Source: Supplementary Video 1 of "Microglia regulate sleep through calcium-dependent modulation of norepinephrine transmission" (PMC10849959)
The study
The authors ask whether microglia, the resident immune cells of the brain, take part in sleep regulation in mice, using microglia-specific calcium imaging and manipulation of Gi-coupled receptor signalling.

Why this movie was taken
To record calcium in one representative microglia before and after chemogenetic Gi activation. Two-photon imaging through a cranial window over the prefrontal cortex of a head-fixed adult mouse (Tmem119-CreERT2; RCL-GCaMP6s; R26-LSL-Gi-DREADD). Microglia express the calcium sensor GCaMP6s (brighter when calcium rises) and the Gi-DREADD hM4Di, activated by intraperitoneal CNO (1 mg/kg). Single panel in pseudocolour, apparently dark blue (low) through magenta to yellow/white (high). Acquisition was at 0.84 Hz; the paper describes a 40-min baseline, then 80 to 120 min after injection. The printed clock (apparently h:min:s) reads 00:00:12 in white in the first frame and 01:19:30 in magenta in the last. Whether the colour change marks the injection, and whether the clock restarts then, is not stated. No scale bar is visible.

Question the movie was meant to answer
Does GCaMP6s fluorescence in the microglia differ before and after CNO, and if so where in the cell and when?

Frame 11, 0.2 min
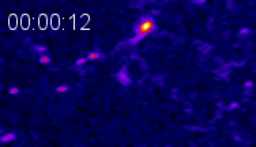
Microglia tile the cortex, each with a small cell body and branched processes that keep sampling nearby synapses, neurons and vessels. In other work in awake mice, calcium activity in their processes is infrequent at rest (PMC7402678). One of their main inputs is Gi-coupled: P2Y12 senses ATP and ADP from active or injured cells. Here CNO will drive hM4Di, a Gi receptor the cell does not normally carry. Gαi should lower cAMP, while the released Gβγ can stimulate PLCβ and so IP3-driven calcium release from the ER; in a microglial cell line, calcium release by a Gαi-linked receptor was reduced by blocking Gαi or PLC (PMC5586346). The test is whether Gi signalling alone raises microglial calcium, and whether any rise involves the soma, the processes or both.

At 12 s into the stretch that the opening card labels baseline, the microglia's processes look mostly quiet. GCaMP6s is intense only in one compact body, most likely the soma, which tapers into a dimmer forking process with a faint swelling on its lower branch. The soma's brightness may reflect its thickness, and so more sensor, as much as its calcium. Thin broken stretches elsewhere fit low calcium, with parts of the arbor probably outside the focal plane. The smaller isolated puncta may be process cross-sections or autofluorescent lipofuscin; calcium signals should fluctuate, whereas autofluorescent granules in microglia do not respond when GCaMP6s does (PMC8973892).

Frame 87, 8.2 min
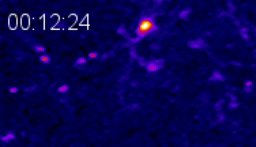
Across 12 min of baseline, the microglia survey their surroundings while somatic signal shows no clear change. The soma stays put and feeds a tapering, forking process. The swollen ending on its lower branch moves steadily away from the soma over the first 10 min, is brightest from about 3 to 9 min, then fades into a thin strand by about 11 min. Meanwhile a sister branch develops a brighter bulb from 11:06 to 12:24, and a compact spot on the soma's other side is bright for a single short spell around 10:24.

Such remodelling is probably actin-driven, as in surveillance described elsewhere. The moving ending fits a growing process tip. The bulbs could also hold local calcium rises, but thicker tips contain more GCaMP6s, and processes can leave the focal plane, so intensity alone cannot decide. The display near its maximum could hide small somatic rises. The puncta away from the arbor stay in place and change little or fade slowly, favouring autofluorescence. CNO effects must therefore exceed this baseline motility.

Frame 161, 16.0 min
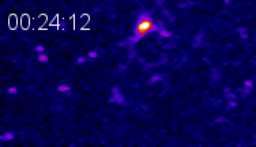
During baseline the microglia keep reshaping their processes while the soma holds its place and slowly gains signal. Its near-maximal core roughly doubles in area between about 10-15 and 20-25 min, while the isolated puncta fade slightly. The gain is gradual over minutes, so it could be a slow rise in somatic calcium, cytoplasm gathering in the soma, or the soma settling into the focal plane.

The bulb on the sister branch has dimmed by 14:12, leaving a dim, curved process that persists to 24:12, with a smaller swelling lying farther from the soma. The branch therefore survived, and the bulb either thinned as cytoplasm shifted outward or lost a local calcium rise. Another swelling reappears along the lower strand, and a process to the soma's other side lengthens around 16:30 to 18:24, then fades.

From about 22:54 a compact spot appears beside the soma; it is bright by 23:36 and still there at 24:12, so it lasts more than a minute and is either a short process or a local calcium rise. Baseline process signals thus vary over minutes.

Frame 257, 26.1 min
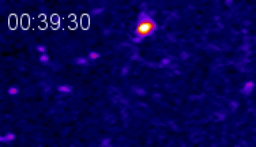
The microglia close out the baseline with signal shifting from arbor to soma. Lit process area falls to its lowest level of the baseline, a small fraction of what it was in the first 20 min, whereas the soma reaches its brightest, about a fifth above the opening 10 min. The isolated puncta fade by roughly a fifth over the same time, so the somatic gain is not a general brightening. It could be a slow calcium rise, cytoplasm gathering in the soma as processes thin, or the soma moving further into the focal plane.

The compact spot beside the soma spreads into a dimmer side process by 26:42, which fades to almost nothing by 37:00. The curved branch below develops a swelling by 26:42 that peaks near 31:48, thins to a strand at 34:30, then carries a smaller bulb again by 39:30. The older swelling farther out disperses by about 31:48, and a distant process site brightens briefly around 34:06. Cytoplasm and membrane are probably being redistributed by actin as the cell surveys, with local calcium possibly adding to the signal.

A convincing CNO response should outlast these fluctuations or spread across the arbor.

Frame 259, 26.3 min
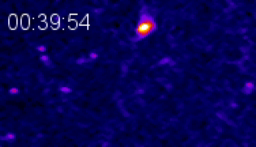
The microglia stay quiet over these 24 s, with no calcium event in soma or processes. The soma keeps the same bright core and position, and the swelling on the curved branch below it only changes from a compact bulb to a slightly more elongated shape, within the variation already seen during surveillance. The isolated puncta stay in place, and their small intensity differences, like the faint tail beside one of them, are no larger than frame-to-frame noise.

With the clock at 39:54, this is probably the end of the 40-min baseline. It is a low reference for the arbor and a high one for the soma, because processes have dimmed and the soma has brightened since the start; the busier processes of the first 20 min are the fairer comparison for CNO. Because the soma's core is near the display maximum, a Gi-driven rise might show more clearly in its dimmer margin and processes. In other DREADD work, intraperitoneal CNO takes several minutes or longer to act, so a response need not begin at injection.

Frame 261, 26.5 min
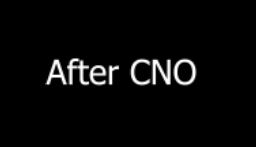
The microglia are out of view here: the movie cuts to a card reading "After CNO", so no calcium or process change can be read from this interval. The card confirms that everything up to 39:54 was before the drug, so the true reference is a slowly brightening soma and a shifting arbor that was busiest in the first 20 min and faint by the end.

Off screen, CNO has been injected intraperitoneally. In other work in mice, CNO is partly converted to clozapine but also enters the brain itself, and after 3.5 mg/kg its free level in cerebrospinal fluid could activate hM4Di at 15 and 30 min but had fallen by 60 min (PMC6418145). The dose here is lower, so hM4Di on microglia is probably engaged gradually over minutes. Gαi should then restrain adenylyl cyclase, with Gβγ freed to act on PLCβ.

The length of the unseen gap is unknown. Handling and injection could also raise noradrenaline, which acts on microglial β2 receptors and in awake mice restrains process extension (PMC7402678), so an early change need not be Gi-driven. The isolated puncta can serve as landmarks to check that the same cell and focal plane return.

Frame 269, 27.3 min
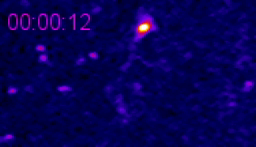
The microglia return in what still looks like a resting state: GCaMP6s is strong only in the compact soma, with no calcium rise spreading through the arbor. The soma tapers into the same kind of faint, forking process seen in baseline, with dim swellings farther out, and isolated puncta are again present. This suggests that the same cell and roughly the same plane were recovered, and that handling and injection left no obvious lasting calcium response, although a brief one could have passed off screen.

The clock has restarted at 12 s, so it now counts post-CNO time, presumably from injection or from the resumption of imaging shortly afterwards. If so, little drug has probably reached the brain and few hM4Di receptors are engaged. The quiet processes therefore do not argue against Gi-driven calcium; they provide a low starting point for detecting it. The soma's core remains near the display maximum, so a modest somatic rise could be hidden.

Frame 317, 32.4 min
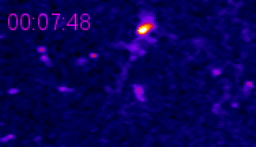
The microglia's processes become clearly more active in the first 8 min after CNO, and by the end more of the arbor is lit than in any baseline frame. A dim swelling below the soma brightens from 12 s, peaks around 6:36, then elongates and dims by 7:48. From about 4:00 the process next to the soma also thickens, and by 7:48 it has spread into several short branches. A compact spot far to the soma's side, possibly another process or cell, appears by 4:42, is distinct by 6:36 and persists.

The landmark puncta hold position and roughly hold brightness, so a whole-field focus shift is unlikely. The swelling's rise over minutes, almost in one place, could be sustained local calcium entry or release, or cytoplasm accumulating in a bulb, which would also bring in more GCaMP6s. Several sites rising together, some already brighter than the brightest baseline swelling, fit hM4Di beginning to engage, with Gβγ probably driving PLCβ. The test is whether the signal persists and spreads.

The soma reshapes rather than brightens: its bright core shifts by about a fifth of the soma's width relative to the landmarks and separates from a dimmer shoulder.

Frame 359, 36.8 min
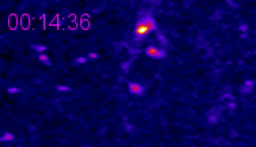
The microglia's process signal keeps growing, to two to three times the lit area of the busiest baseline minutes, while the soma shows no lasting rise. The lower swelling divides into two linked bulbs by about 8:12 to 8:30. The outer one fades around 12:18 as the inner one brightens sharply, and the inner bulb is still bright at 14:36. Nearer the soma, a diffuse process patch condenses into a bead by 11:00, which becomes one of the brightest process sites by 14:36, while the neighbouring swelling fades to a strand. Both bulbs at times reach well above the brightest baseline swelling, the inner one nearly double.

The brief dimming at 13:36 also affects the soma and several landmark puncta, so it is probably a momentary focus or motion shift. Two bulbs brightening while their neighbours fade could be cytoplasm shifting between branches, but shifting cytoplasm alone should not raise the lit area of the whole arbor for this long, so added calcium is plausible. hM4Di may be engaging now, with Gβγ-driven, IP3-mediated release probably contributing in processes. Process outgrowth or entry into the plane could also add area. A distant spot present at 7:48 had faded by 9:06.

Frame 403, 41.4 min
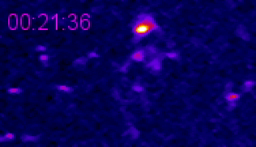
The microglia hold their highest process activity so far, now spread over more sites instead of concentrated in two bright bulbs. Lit process area peaks around 15 to 20 min at about two and a half times the busiest baseline minutes, and it has stayed above every baseline frame since about 8 min, so this is a sustained response of the arbor even though individual sites change. The bead near the soma spreads into short prongs by 15:30 and splits into several spots by 16:48; by 21:36 it is a diffuse patch beside a brighter spot on the neighbouring branch. The lower bulb stretches, shows a second swelling farther out at 16:48, then shrinks to a dim remnant.

A process rising from the soma's far pole flares from about 17:24 to 18:42, and at 18:24 the soma, this process and the nearby spots are briefly bright together. A longer strand from the soma can be traced between about 17:06 and 19:24.

Splitting and spreading fit actin-driven remodelling, while the prolonged rise across the arbor fits calcium release under hM4Di; the two may go together, as process calcium and extension do elsewhere (PMC7402678). A distant site is intense at 21:36, too new to interpret. The soma shows no lasting rise.

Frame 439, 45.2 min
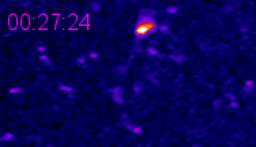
The microglia's prolonged process response now subsides: lit process area falls from well above any baseline frame at 22:54 to early-baseline levels by about 24:24. The patch and bead beside the soma break into separate spots by 22:36 and are mostly faint by 24:24. What signal remains shifts outward along one long process. A thin, curved process can be traced far below the soma at 22:36. Small swellings form along its outer part from 23:30, and its far end holds a compact bright spot by 27:24. This could be cytoplasm moving outward as the branch remodels, or successive local calcium rises along it.

The distant site that was intense at 21:36 has weakened by 22:36 and is dim by 23:30 while the landmark puncta hold, so it was a brief transient or a process crossing the plane. Two faint spots beside the soma at 27:24 are too new to interpret. The soma's core looks slightly broader, within its earlier variation.

A response that starts within minutes and ends after about 18 min fits hM4Di signalling that desensitises or calcium stores that run down, but the movie reports neither, and an injection-related surge that wears off would look similar.

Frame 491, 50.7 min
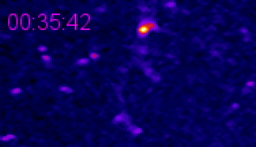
The microglia light up again for about 5 min: from 29:54 to 34:24 lit process area is mostly above any baseline frame, peaking near 31:50, then it falls back by 35:42. On the long curved process a diffuse stretch condenses into a bright bulb by 30:12. Around 30 to 32 min the bulb, a bead nearer the soma, a bead close to the soma and the far tip are all bright at once. By 32:48 the bulb has given way to one farther out, which stays linked to the tip swelling through 35:42. On the neighbouring branch, a diffuse patch gathers into a bead by 34:06, then stretches and dims. A process site beyond the soma's far pole, present from about 28 min, is strong at 30 to 32 min too.

Sites spread from near the soma to the far tip and brightening together fit a cell-wide calcium rise riding on the branches better than one parcel of cytoplasm moving outward. The outward step afterwards and the changing outlines still fit actin-driven redistribution. The landmark puncta hold, which argues against a focus shift. If Gβγ–PLCβ signalling under hM4Di is responsible, it acts in bouts. The soma does not brighten with the processes, and its core is slightly smaller at 35:42.

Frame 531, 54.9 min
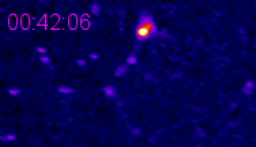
The microglia reverse the earlier outward shift on the long curved process: signal leaves its far end and reappears closer to the soma, with overall process activity back near early-baseline levels. At 36:42 a faint strand links the soma to the outer swellings, supporting that they belong to this cell. The outer swellings then dim, a mid-branch swelling grows between 38:54 and 39:54, and the stretch next to the soma fills in. By 42:06 that stretch has resolved into a chain of beads, while the tip is only a faint remnant. The neighbouring branch's bead also fades. A short projection from the soma's other flank is bright from about 36:00 to 38:18, then thins.

This inward sequence takes minutes, slow for a propagating calcium wave, and fits cytoplasm being redistributed or the process moving through the focal plane, with local calcium possibly adding to the beads.

The soma's saturated core grows at 41:06 to 42:06, while several landmark puncta stay level or dim. That could be an early somatic calcium rise under Gi signalling, but shape change is equally possible, so persistence must decide.

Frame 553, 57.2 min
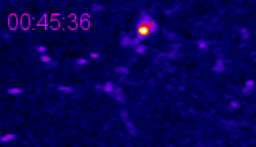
The microglia's arbor continues to quieten, with lit process area within its early-baseline range, while a short new process grows at the soma. It appears beside the soma at 43:42, broadens, and forks by 44:54, ending in two dim swellings at 45:36. Along the long branch, signal passes from the bead nearest the soma to the next one out by 43:06, and both later fade. The mid-branch swelling nearly disappears at 43:06, then returns as the outer strand faintly fills in again.

Away from these branches, several distant process sites become distinct by 45:36, along with a faint mesh beyond the soma. They are weak and do not make up for the loss of signal in the cell's own arbor, so this is not a broader calcium response. The new side process looks like ordinary remodelling. If hM4Di is still engaged, Gβγ–PLCβ signalling is not lifting process calcium here.

The soma's core is largest at about 42:42 and shrinks quickly after 43:06, so the possible somatic rise I raised earlier did not persist. A single smeared frame near 43:20 is tissue motion and carries no calcium information.

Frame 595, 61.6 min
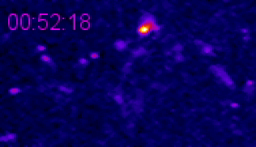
The microglia's signal moves to the other side of the soma from the long curved branch, while this cell's main arbor sinks to its quietest since the first minutes after CNO. On the far side, one distant site stretches by 46:54, resolves into two linked swellings by 48:48, concentrates in a bright outer bulb at 51:18, then evens out along a straight process by 52:18. A second site stays visible throughout, splitting and condensing again, while weaker swellings between it and the soma come and go. These processes may belong to this cell or a neighbour.

Meanwhile the curved branch loses its mid-branch swelling and outer strand by 48:48, and only patchy signal returns. The landmark puncta hold, so focus drift alone is unlikely. The far side was lit about as widely for a few minutes in baseline, so its present activity, though longer, is weak evidence for Gβγ–PLCβ calcium under hM4Di, and the changing outlines show that cytoplasm is also being redistributed.

The soma's core elongates and a short side projection appears at 52:18. Its near-maximal area is smaller than in the first half hour after CNO, so the soma is dimming rather than gaining calcium signal.

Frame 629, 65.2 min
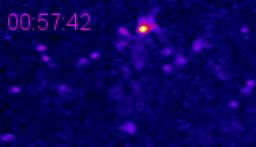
The microglia's processes light up again on both sides of the soma, and from about 53:36 the arbor is at times more widely lit than in any baseline frame, although individual sites are still replaced within minutes. On the long curved branch, the mid-branch swelling grows by 53:54, stretches outward by 55:12, and gives way to a compact bulb at the far end by 56:48. This repeats the earlier outward shift and, over about 3 min, fits cytoplasm being redistributed better than a calcium wave.

On the other side, the straight process joins into a nearly continuous strand at 53:18 but is mostly gone by 57:42. A swelling between it and the soma lasts longer, from 53:18 to 56:48, then gives way to three separate spots.

A new spot close to the soma appears at 56:48 and brightens by 57:42, perhaps a local Gβγ–PLCβ calcium rise or a thickening process tip. A renewed rise across many sites suggests another bout of process recruitment, weaker than the first one after CNO. The soma extends a faint projection and is dimmer than early after CNO while the landmark puncta are nearly unchanged, so its calcium is not rising with the processes.

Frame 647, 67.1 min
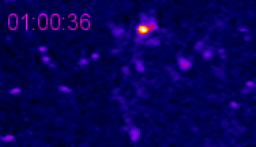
The microglia reach the peak of their third bout of process activity since CNO, with lit process area nearly twice the busiest baseline minutes an hour after the clock restarted. It is made of several separate sites rather than a uniform glow. Of the three spots on the far side from the long curved branch, one brightens by 58:24 and stays bright to 1:00:36, while its two neighbours fade. It stretches at 1:00:18 and shifts slightly outward, so a local Gβγ–PLCβ calcium rise is possible, but cytoplasm gathering into one swelling would look similar.

The new spot close to the soma loses its intensity within 42 s and becomes diffuse. A process patch beneath the soma spreads at 58:24, then thins. On the long branch, a mid-branch bead brightens by 58:42 and persists more dimly, while the far-end bulb spreads, regathers and moves slightly outward along a strand that is now traceable, so that tip is still extending.

The soma's margin broadens slightly around 58:42, then returns, giving no lasting somatic rise. In other work free CNO has largely fallen by an hour (PMC6418145), so a late bout may depend on lingering ligand, or on surveillance unrelated to the drug.

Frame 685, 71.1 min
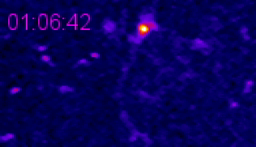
The microglia's third bout of process activity fades, and signal gathers instead at the base of the long curved branch. The soma's margin bulges toward that branch from 1:02:54, becomes a distinct bright bulb by 1:04:48, stretches at 1:05:42, then dims to a diffuse patch by 1:06:42. From 1:04:48 a faint strand runs from this base toward the branch, so the bulb is probably a primary process root. Cytoplasm pushed into the root, a local Gβγ–PLCβ calcium rise, or both could explain it. The soma's core does not brighten with it; it drops below its usual near-maximal level around 1:04, recovers as the bulb forms, and is about a fifth dimmer overall than in the first minutes after CNO, more than the landmark puncta have faded.

Elsewhere, the bright far-side spot stretches and fades to almost nothing by 1:05:42, weakening it as a sustained Gi response. The long branch's end bulb broadens at 1:01:36, elongates, and becomes a dimmer forked tip, which looks like remodelling. A patch on the soma's other flank disperses and regathers as a rounded swelling. The landmark puncta mostly hold, so these local changes are unlikely to be a whole-field focus shift.

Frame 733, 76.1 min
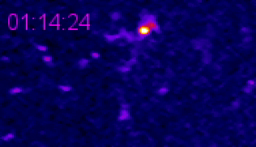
The microglia send the signal that had gathered at the base of the long curved branch outward along it. A bead separates from the root at 1:08:00, the next stretch fills by 1:09:18, and it condenses into a bright bulb by 1:09:54 to 1:10:36. That bulb spreads into a dimmer, branched swelling, while a bead farther out appears by about 1:12:30 and broadens by 1:14:24. The old forked tip fades. Minutes per step, with each swelling changing shape, fits actin-driven redistribution of cytoplasm better than a propagating calcium wave, and suggests that the earlier root bulb was at least partly displaced cytoplasm. The first bulb forms where beads had lit before, so a preferred site, such as a branch point or local calcium store, is also possible.

On the soma's flank, the rounded swelling disperses and a side process joins the soma by 1:13:06, becoming clearer at 1:14:24, so that swelling probably belonged to this cell. The soma's core flickers, with one brief dimming around 1:08:36 that is probably focus or motion, and stays dimmer than in baseline. More than an hour after the clock restarted, any Gβγ–PLCβ calcium signal remains local and hard to separate from remodelling. A new distant spot at 1:14:24 is too recent to interpret.

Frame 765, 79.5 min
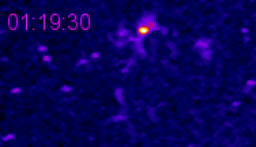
The microglia end with weak GCaMP6s signal in several processes at once, far more than at the nearly silent end of baseline but only about as much as in the busiest baseline minutes. The soma shows no rise and is about a quarter dimmer than its baseline average. On the long curved branch, a strand links the mid-branch swelling to the end bulb by 1:15:00 and breaks up by 1:17:00. The root then refills, from a bead at 1:17:36 to a short process at 1:19:30, as the flattening end bulb dims. The flank process spreads, then splits into two spots by 1:18:54. This fits continuing actin-driven remodelling.

The distant spot from 1:14:24 fades by 1:17:00, so it was transient. Farther out, a diffuse site condenses into two linked swellings from 1:17:00, while the landmark puncta stay fairly steady.

The strongest evidence for a Gi effect is therefore the long bout of process signal between about 5 and 23 min, not this closing state. It is compatible with Gβγ–PLCβ calcium release under hM4Di. However, shape, focus, bleaching and injection effects remain confounded in this one cell; a shape reference and CNO controls without hM4Di would be needed to separate them.

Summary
Microglia survey cortex by extending and withdrawing fine processes. CNO-activated hM4Di should lower cAMP through Gαi, and the freed Gβγ can drive PLCβ and IP3-mediated calcium release. During the 40-min baseline (clock 00:12 to 39:54), faint process swellings formed and dispersed over minutes; process signal was busiest in the first 16 min and almost gone at the end, while the soma brightened by about a fifth. After CNO, at 12 s on the restarted clock, the arbor was still quiet. Process signal then rose from about 4 min, exceeded every baseline frame in almost all frames from about 6 to 23 min, and peaked around 15 to 20 min, with single bulbs up to nearly twice the brightest baseline swelling. It fell back by 24:24, rose again from 29:54 to 34:24, when sites along the whole long branch lit together, sank to a low at 46 to 51 min, and rose a third, weaker time from about 53:36 to 1:03. It ended at the level of the busiest baseline minutes. The soma did not brighten with these bouts and from about 30 min slowly dimmed.

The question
Yes for the processes, with limits on cause. GCaMP6s fluorescence in the arbor is higher after CNO: averaged over the recordings, lit process area is almost three times baseline, and at its peak two to three times the busiest baseline minutes. It begins within about 4 to 5 min of the restarted clock and comes in bouts, the first lasting some 18 min. The frames at 12:24 and 14:36, compared with baseline 12:24, show this best; 27:24 and 48:30 show the quiet spells between. The soma shows no sustained rise and ends about a quarter below its baseline average, more than the isolated landmark puncta faded since CNO; its core is near the display maximum, so a brief rise could be hidden. The rise cannot be assigned securely to calcium or to Gi signalling: processes change shape and plane, there is one cell, and no shape reference or CNO control without hM4Di is shown. Landmark puncta held position, so a whole-field focus shift is unlikely.

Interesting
1. Process activity after CNO comes in bouts (about 5 to 23, 30 to 34 and 54 to 63 min) rather than as one plateau. Receptor desensitisation, store depletion and refilling, or falling drug levels could contribute; in other work free CNO in cerebrospinal fluid had dropped by 60 min (PMC6418145), yet the last bout comes then. Confidence in the bouts is good, in their cause low. Repeating with vehicle, a longer-acting ligand and PLCβ or IP3-receptor inhibition would test it.

2. Soma and processes behave separately: in baseline the soma brightens as the arbor fades, and after CNO the arbor rises without the soma. This suggests separate calcium compartments, or cytoplasm moving between soma and processes. Confidence is moderate for the pattern, low for the cause, because of saturation, slow focus change and bleaching. Unsaturated imaging with a calcium-insensitive red fluorophore and z-stacks would separate volume from calcium.

3. Some events stay in place and others travel. Sites from the root to the far tip brighten together at 30 to 32 min, as a shared calcium rise would, whereas the root bulb at 1:04:48 is followed by a separating bead (1:08:00) and a bulb farther out (1:10:36), as moving cytoplasm would. Calcium and remodelling may be coupled, as elsewhere (PMC7402678). Photoactivating a cytosolic fluorophore in the soma, with and without local actin inhibition, would show what moves.

